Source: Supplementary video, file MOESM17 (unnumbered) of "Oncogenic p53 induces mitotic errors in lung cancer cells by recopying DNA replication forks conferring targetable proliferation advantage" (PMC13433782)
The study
The authors compare human lung cancer cells that carry a mutant p53 with matched cells in which that p53 has been depleted by shRNA. They look at DNA replication, cell division and the response to inhibitors of checkpoint kinases.

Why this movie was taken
It is one of a set filming H1975 cells, mock-depleted (shCT) or p53-depleted (shp53), with vehicle, an ATM inhibitor, a Chk1 inhibitor or both. Here the cells are shp53 and receive both inhibitors (KU-60019, 1 µM, and MK8776, 10 µM; treated for 24 h, then filmed). All cells stably express histone H2B tagged with GFP, so chromatin is green. Left panel: GFP alone; right panel: the same field with GFP over a transmitted-light image. The figure legend gives 5 min per image, the methods 3 or 5 min depending on the lens; it is unsure whether the 16 frames here keep that spacing. No clock or scale bar is evident.

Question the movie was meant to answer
How do p53-depleted cells behave under both inhibitors, in terms of cell cycle progression, division and survival?

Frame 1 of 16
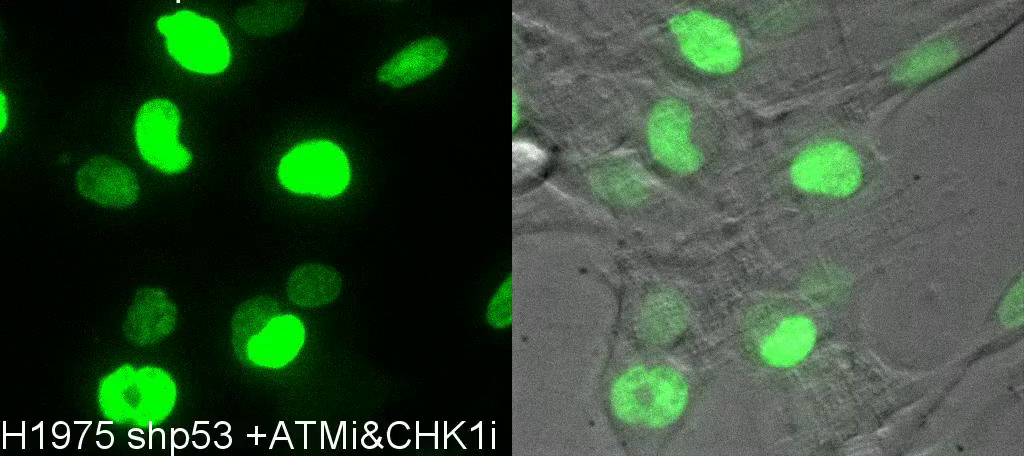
These are human lung cancer cells, and their H2B-GFP sits in nucleosomes, so it reports how chromatin is packaged through interphase, mitosis or death. Normally ATM responds mainly to double-strand breaks, while Chk1, acting downstream of ATR, limits origin firing and holds back CDK activity by restraining CDC25, so cells with unfinished or damaged DNA delay mitosis. Here both kinases have been inhibited for 24 h in cells depleted of their mutant p53. The test is whether these cells still cycle and divide cleanly, enter mitosis with damaged DNA, or die.

At this moment nearly all the cells are in interphase: they lie flat and spread, and their chromatin fills smooth-edged nuclei, with no clear metaphase plate or separating anaphase sets. The large brightness differences between nuclei probably reflect unequal reporter expression and focus more than condensation, since the brightest are saturated in the GFP panel. Several nuclei are misshapen, one indented like a kidney and one ring-shaped around a dark centre. Ring and lobed nuclei can follow faulty mitotic exit, but a true toroidal nucleus has a void about as dark as the background (PMC10822581), and this centre keeps roughly 40% of the rim's signal. A large nucleolus, which excludes H2B, or a dent is therefore at least as likely as a hole, and a prometaphase ring remains possible. One rounded, refractile cell at the field's edge could be mitotic or dying.

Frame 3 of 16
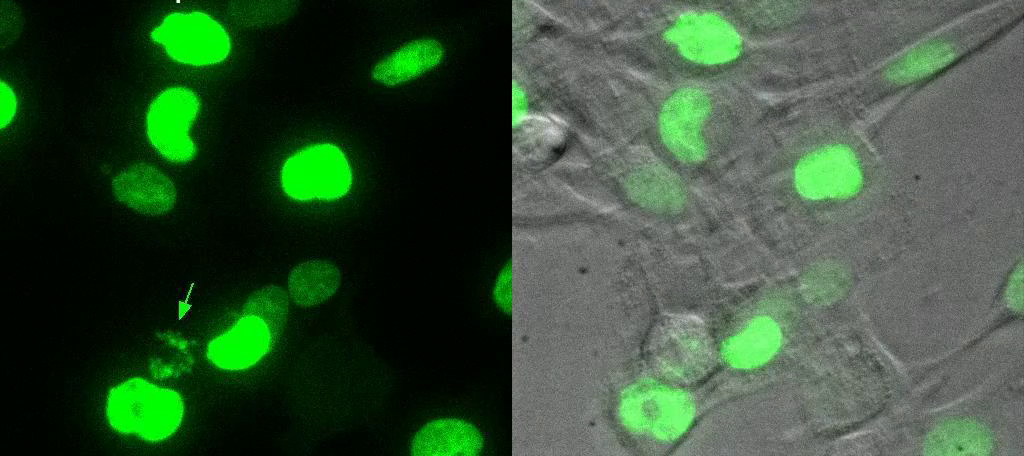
One p53-depleted cell, just above the ring-shaped nucleus and marked by the authors' arrow, has most likely entered mitosis. Its weakly labelled chromatin first turned granular, then resolved into separate clumps with no smooth nuclear outline, while the once-flat cell rounded up. Together these suggest CDK1-driven condensation, nuclear envelope breakdown and loosened adhesion.

The H2B-GFP clumps are irregular and form two loose patches around a dim gap, not a compact ring or plate. This could be ordinary early prometaphase, before the spindle gathers the chromosomes. It could also be fragmented chromatin from a cell that entered mitosis with unfinished replication, as reported after Chk1 inhibition in other cells; this frame cannot separate the two. Apoptotic fragmentation is less likely, since there are no smooth, dense balls or blebs.

The ring-shaped nucleus kept its smooth edge and hole while this neighbour condensed, which favours a misshapen interphase nucleus over prometaphase. The other labelled nuclei stay in interphase.

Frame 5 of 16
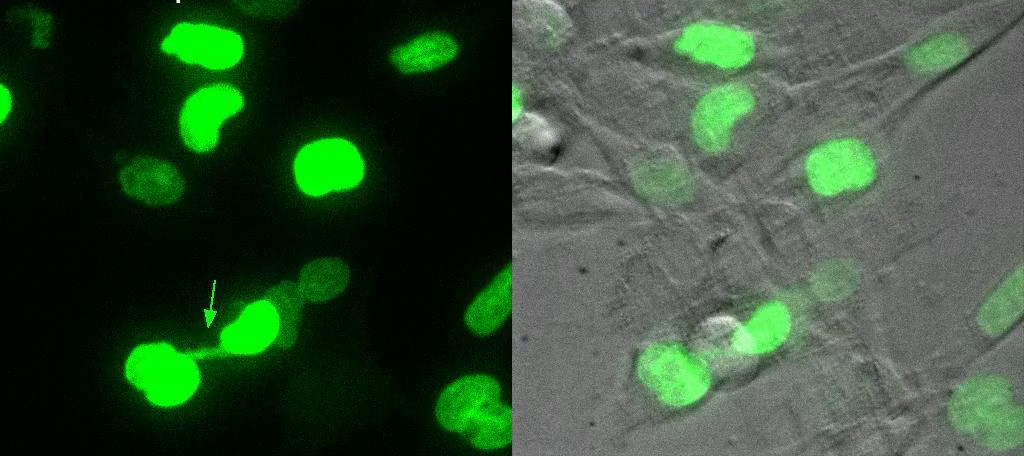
The arrowed p53-depleted cell has gathered its chromosomes into what looks like a metaphase plate. The scattered H2B-GFP clumps gave way to a thin bar by the next frame, and the bar persists in the rounded cell, now at a different angle. Such alignment needs kinetochores attached to a working bipolar spindle, and the bar's turn probably reflects rotation of the spindle or of the whole cell.

This weakens the earlier idea of fragmented chromatin and favours ordinary prometaphase, though it does not show that replication was complete. A chromatin bridge between the two bright nuclei is unlikely, because the bar replaced this cell's own clumps. Glare from those nuclei could still hide unaligned chromosomes at its ends.

A second cell, at the upper-left edge, is probably entering mitosis too: its chromatin has become a ragged, compact patch as the cell rounded up. So some cells still enter mitosis with both kinases inhibited; neither has separated its chromosomes yet.

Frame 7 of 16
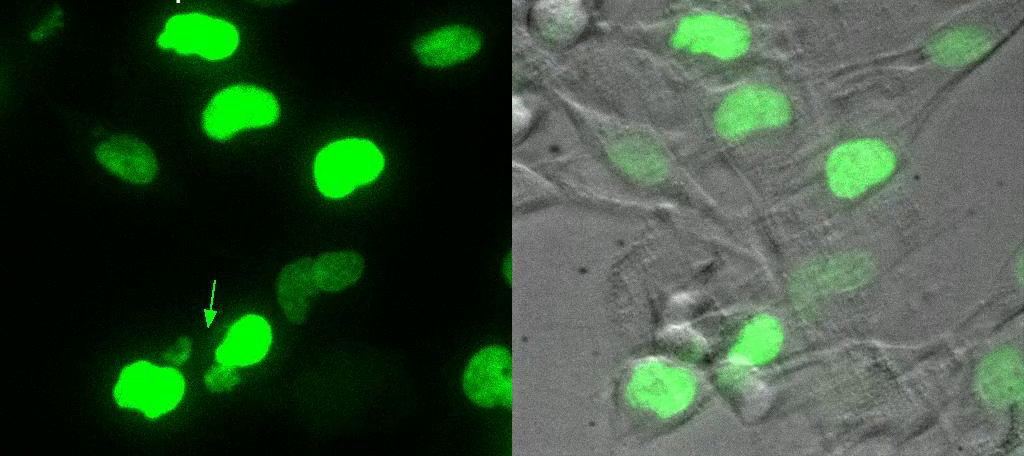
The arrowed p53-depleted cell has separated its chromosomes and is cleaving in two. Its plate was still in place one frame ago; now two H2B-GFP masses lie on either side of a dark gap, each with its own rounded, refractile cell body. This abrupt split fits satisfaction of the spindle checkpoint: APC/C-Cdc20 triggers loss of cohesin and cyclin B, after which spindle forces part the chromatids and an actomyosin ring divides the cytoplasm. The extra bulge on the upper daughter is probably cortical blebbing, common at cytokinesis, though early death cannot be excluded.

No chromatin bridge or lagging fragment is visible between the masses, but this weak label could miss thin threads, and the bright neighbour's glare prevents judging whether the shares are equal.

The second mitotic cell, at the upper-left edge, has formed a bar, probably a metaphase plate, and has not clearly split. At least one cell therefore completes segregation with both kinases inhibited; its daughters' survival remains open.

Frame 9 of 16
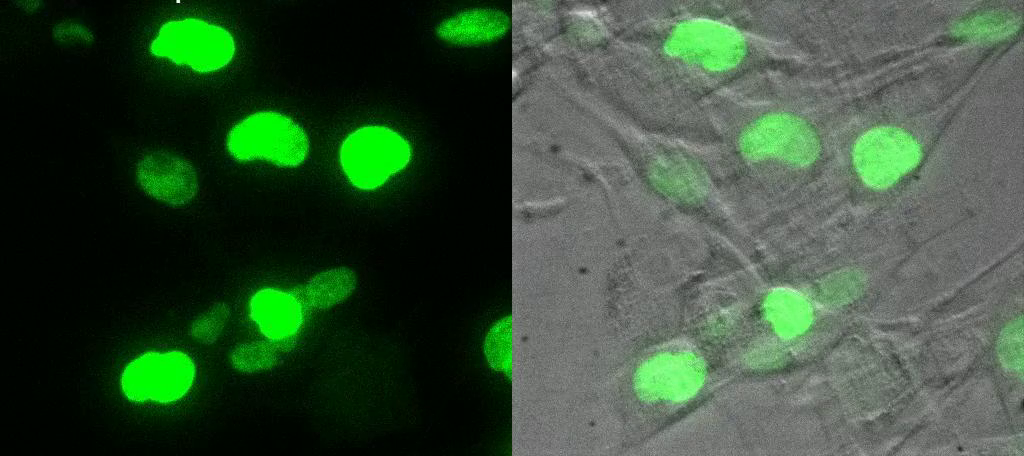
Both mitotic p53-depleted cells have now divided, and the first cell's daughters are returning to interphase. Their H2B-GFP masses have changed from small, ragged sets to larger, smooth, dimmer ovals, while the rounded bodies have spread flat again. This fits mitotic exit: falling CDK1 activity and phosphatases let chromatin decondense, nuclear envelopes re-form and adhesions rebuild. The upper daughter's bulge has gone, favouring cytokinetic blebbing over early death.

The second cell, at the upper-left edge, went from bar to two separated chromatin sets by the next frame, which the authors also arrowed. One daughter nucleus is now broader; the other is cut off by the field edge.

Neither pair shows an obvious micronucleus or bridge, though a bright nucleus overlaps the first pair and could hide one. So two cells have completed division with both kinases inhibited, without visible catastrophe so far; subtle DNA damage and longer-term survival remain untested. Such rapid respreading hints that these frames may be more than 5 min apart.

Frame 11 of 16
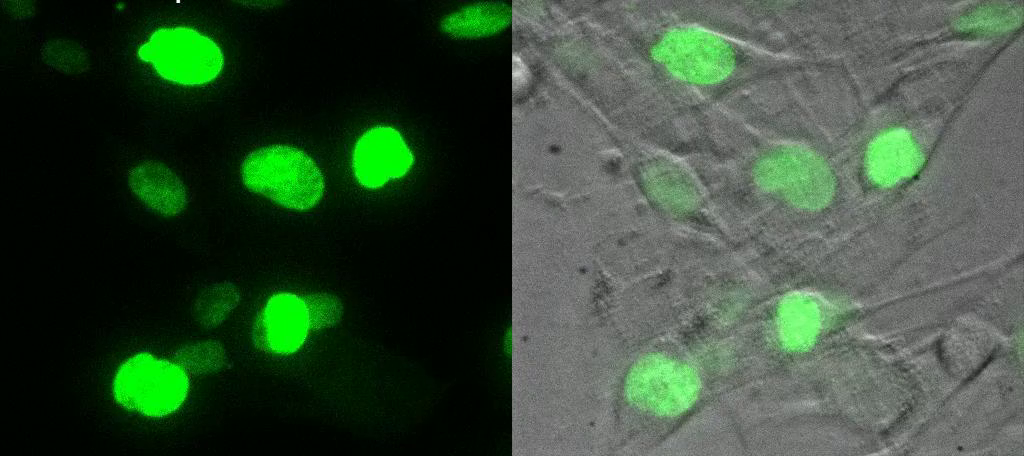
Both recent divisions have held: the p53-depleted daughters are settling into interphase, with no sign of re-fusion or death under the two inhibitors. The first cell's daughters are the two dim ovals lying between the formerly ring-shaped nucleus and the bright central one, while the dim nuclei flanking the central one were there before the division. Each daughter carries roughly half of the mother's H2B-GFP, which argues against a grossly unequal split. One stands clear; the other is slipping partly under the formerly ring-shaped nucleus and has a small pointed tip facing away from its sister, possibly a trailing chromosome or a nuclear bleb rather than a bridge. At the upper-left edge, the fully visible daughter nucleus has become rounder and fainter as its cell flattened, as expected when chromatin decondenses and spreads.

No other labelled cell has begun mitosis. The kidney-shaped nucleus has lost much of its indentation and shows a grainier, dimmer interior; without discrete chromosomes, this probably reflects nuclear turning or flattening rather than prophase. The large nucleus at the top keeps a small side bud, which could mark a weak lamina or an earlier faulty division. At lower right, a cell without clear H2B-GFP has rounded up beside a large flat one. The refractile body at the left edge, present since the start, still lacks detectable H2B-GFP and has not divided, which makes mitosis an unlikely explanation; detachment, death or debris remain.

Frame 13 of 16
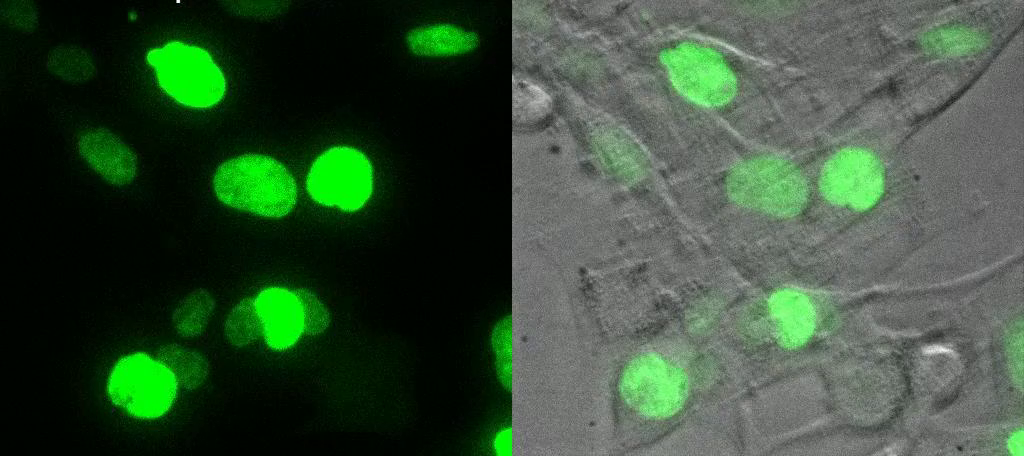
The labelled p53-depleted cells remain in interphase and are mainly moving and reshaping, with no new division. The bright nucleus at the colony's right side travelled inward and became rounder, stopping beside the formerly kidney-shaped nucleus. The colony margin next to it withdrew while surface debris stayed put, so this is cell movement, probably adhesion release and actomyosin contraction that also relieved tension on the nucleus. Its cell stays flat, arguing against mitotic entry, though saturation hides any early condensation. A shift of over half a nuclear diameter in two frames again hints at intervals longer than 5 min.

The formerly kidney-shaped nucleus is now a smooth oval without discrete chromosomes, supporting reshaping over prophase. The first cell's daughters stay in interphase: one is a smooth, separate oval, and the other lies partly under the formerly ring-shaped nucleus and no longer shows its pointed tip.

At lower right, the rounded cell without clear H2B-GFP has stayed round and is now strongly refractile on one side. Mitosis, detachment or early death are all possible.

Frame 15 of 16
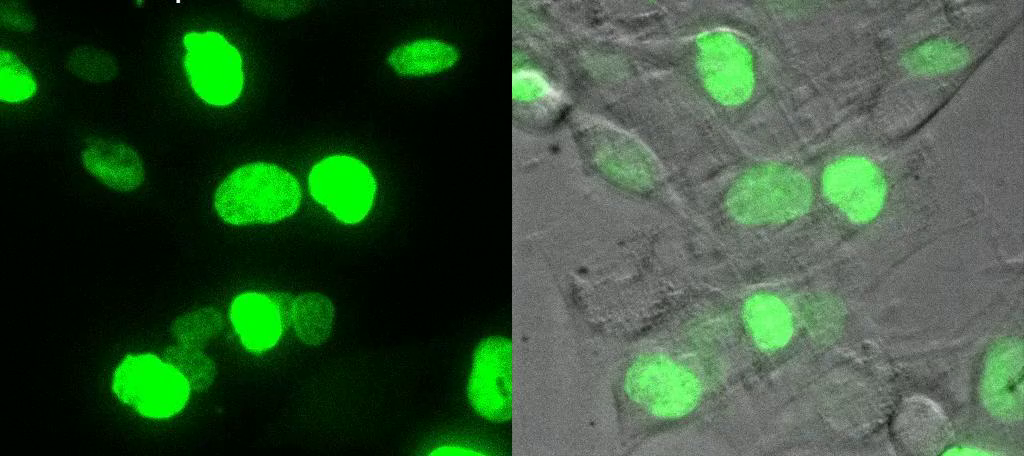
The p53-depleted cells are still in interphase and still moving, and no labelled cell visibly enters mitosis or dies. At the left edge, a bright, smooth-edged H2B-GFP nucleus has appeared within one frame at the refractile body. No promoter could build such a signal that fast, so the nucleus must have moved in from outside the field. The body had been largely in view without any nucleus just before, so a labelled neighbour sliding against or under it is likelier than the body's own nucleus appearing, though the cropped view cannot settle it.

Nearby, a dim nucleus has become unevenly labelled with one ragged side as its cell narrowed to a spindle. Folding under cytoskeletal tension is likelier than prophase, since no separate chromosomes appear.

The first division's two daughter nuclei have drifted back against each other beside the formerly ring-shaped nucleus and remain dim ovals, with no visible condensation. A faint H2B-GFP dot lies a little way from one of them and could be a micronucleus or debris. At lower right, the unlabelled rounded cell has moved along the margin of its flat neighbour. It has now stayed round for longer than either labelled mitosis took to divide, without splitting, which makes an ordinary mitosis less likely; it shows no bursting or fragmentation.

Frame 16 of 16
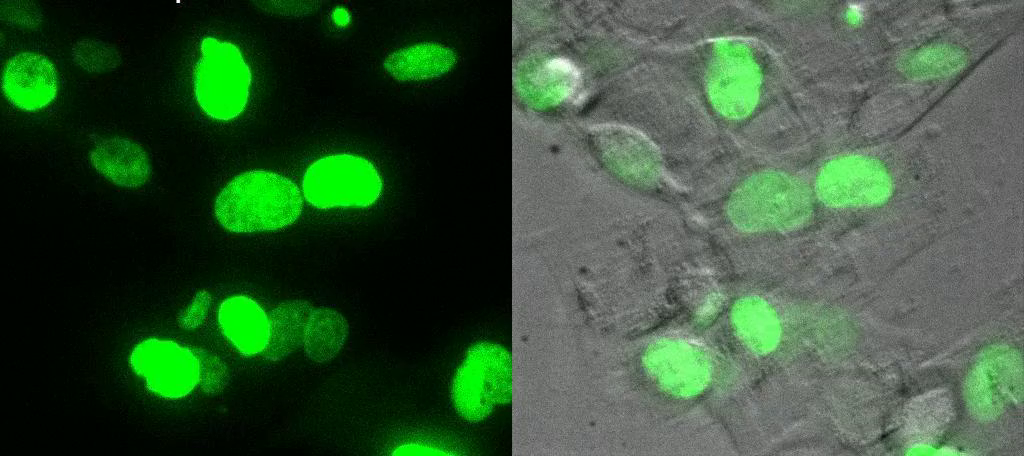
One daughter of the first division has rounded up and compacted its nucleus, the first sign of possible death after a completed mitosis under both inhibitors. Its H2B-GFP oval shrank within one frame to a short, smooth bar of a little over half its earlier area and about twice as bright, with total signal roughly unchanged, while its flat cell turned round and refractile. A new metaphase plate is unlikely: this cell divided nine frames ago, its H2B-GFP signal has not doubled, and the rounded body is clearly smaller than the mother was in mitosis. Early apoptotic condensation fits, and so does detachment with a flattened nucleus seen edge-on. In the matched mock-depleted movie with both inhibitors, an interphase cell that later fragmented began with the same sudden rounding and compaction. Here no fragmentation has yet been seen.

The other daughter remains a dim oval beside the formerly ring-shaped nucleus, with the faint dot still nearby. The left-edge nucleus has moved fully into view and is round with dark, nucleolus-like patches, favouring interphase. It lies off-centre from the refractile body, as expected for two neighbouring cells. The top nucleus's bud is more distinct, but still attached.

A tiny, intense H2B-GFP ball with a refractile body has appeared at the top, possibly an apoptotic fragment that drifted in; no labelled cell was seen producing it.

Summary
H2B-GFP marks chromatin, so it reports mitotic entry, segregation and exit. ATM and Chk1 normally delay mitosis when DNA is damaged or incompletely replicated; here both had been inhibited for 24 h in p53-depleted cells. Nominal times assume 5 min per frame, though gaps are probably longer: a vehicle-treated p53-depleted cell goes from clumped chromatin to anaphase in two frames, and 10 min would be very short.

Most cells stayed flat, motile and in interphase. One weakly labelled cell condensed its chromatin by frame 3 (10 min), held a thin plate in frames 4 to 6 (15 to 25 min), cleaved by frame 7 (30 min), and had separate, decondensing daughter nuclei by frame 9 (40 min), each with roughly half the mother's H2B-GFP. A second cell, at the upper-left edge, condensed at frame 5 and split at frame 8 (35 min); its daughters stayed in interphase.

At frame 16 (75 min) one daughter of the first cell abruptly rounded and its nucleus compacted to a little over half its area. No third mitosis was seen.

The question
Partly answered. Some p53-depleted cells still enter mitosis, align chromosomes, divide and flatten out under both inhibitors (frames 3 to 9 for the first cell, 5 to 10 for the second). Neither division showed an arrest, obvious bridge or multipolar split, although glare and weak label could hide small errors. In the matched mock-depleted movie with both inhibitors, the one division seen ended differently: both daughters stayed round with condensed chromatin, at least one breaking up into several dense balls, and a nearby interphase cell also fragmented. This contrast suggests that depletion softens the drugs' effect, but it rests on very few cells.

Survival is less clear. Most labelled cells persisted to frame 16, but one daughter became compact, and a fluorescent ball (frame 16) and a lasting rounded cell without clear label (frames 10 to 16) could reflect death. Two divisions in a short view give no rates, and S-phase progression is invisible with H2B-GFP.

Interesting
1. A first-division daughter shrank and brightened while its cell rounded (frames 15 to 16), with unchanged total H2B-GFP. This could mean delayed death after an outwardly normal division, or just a detached cell with its nucleus edge-on. Confidence is low to moderate, since it is the last frame; longer single-cell tracking with a caspase-3 reporter and annexin V would test it.

2. Lobed, ring-like and budded nuclei were present from frame 1, and the top nucleus kept its bud to frame 16. They could record earlier faulty mitoses, polyploidy or a weak lamina. The ring is the weakest case: its centre was never as dark as the background and was lost after about frame 8, so it may have been a nucleolus or a dent. Lamin and nucleolar staining, DNA content and chromosome FISH, compared with vehicle and shCT cells, would help.

3. A faint speck travels beside the dim left nucleus through frames 1 to 8, then can no longer be told apart from it, and a fainter dot lies near a first-division daughter in frames 14 to 16. Either could be a micronucleus from missegregation. Confidence is low to moderate for the speck and low for the dot; z-stacks with DNA, lamin, centromere and γH2AX staining would distinguish a whole chromosome, a broken fragment and debris.

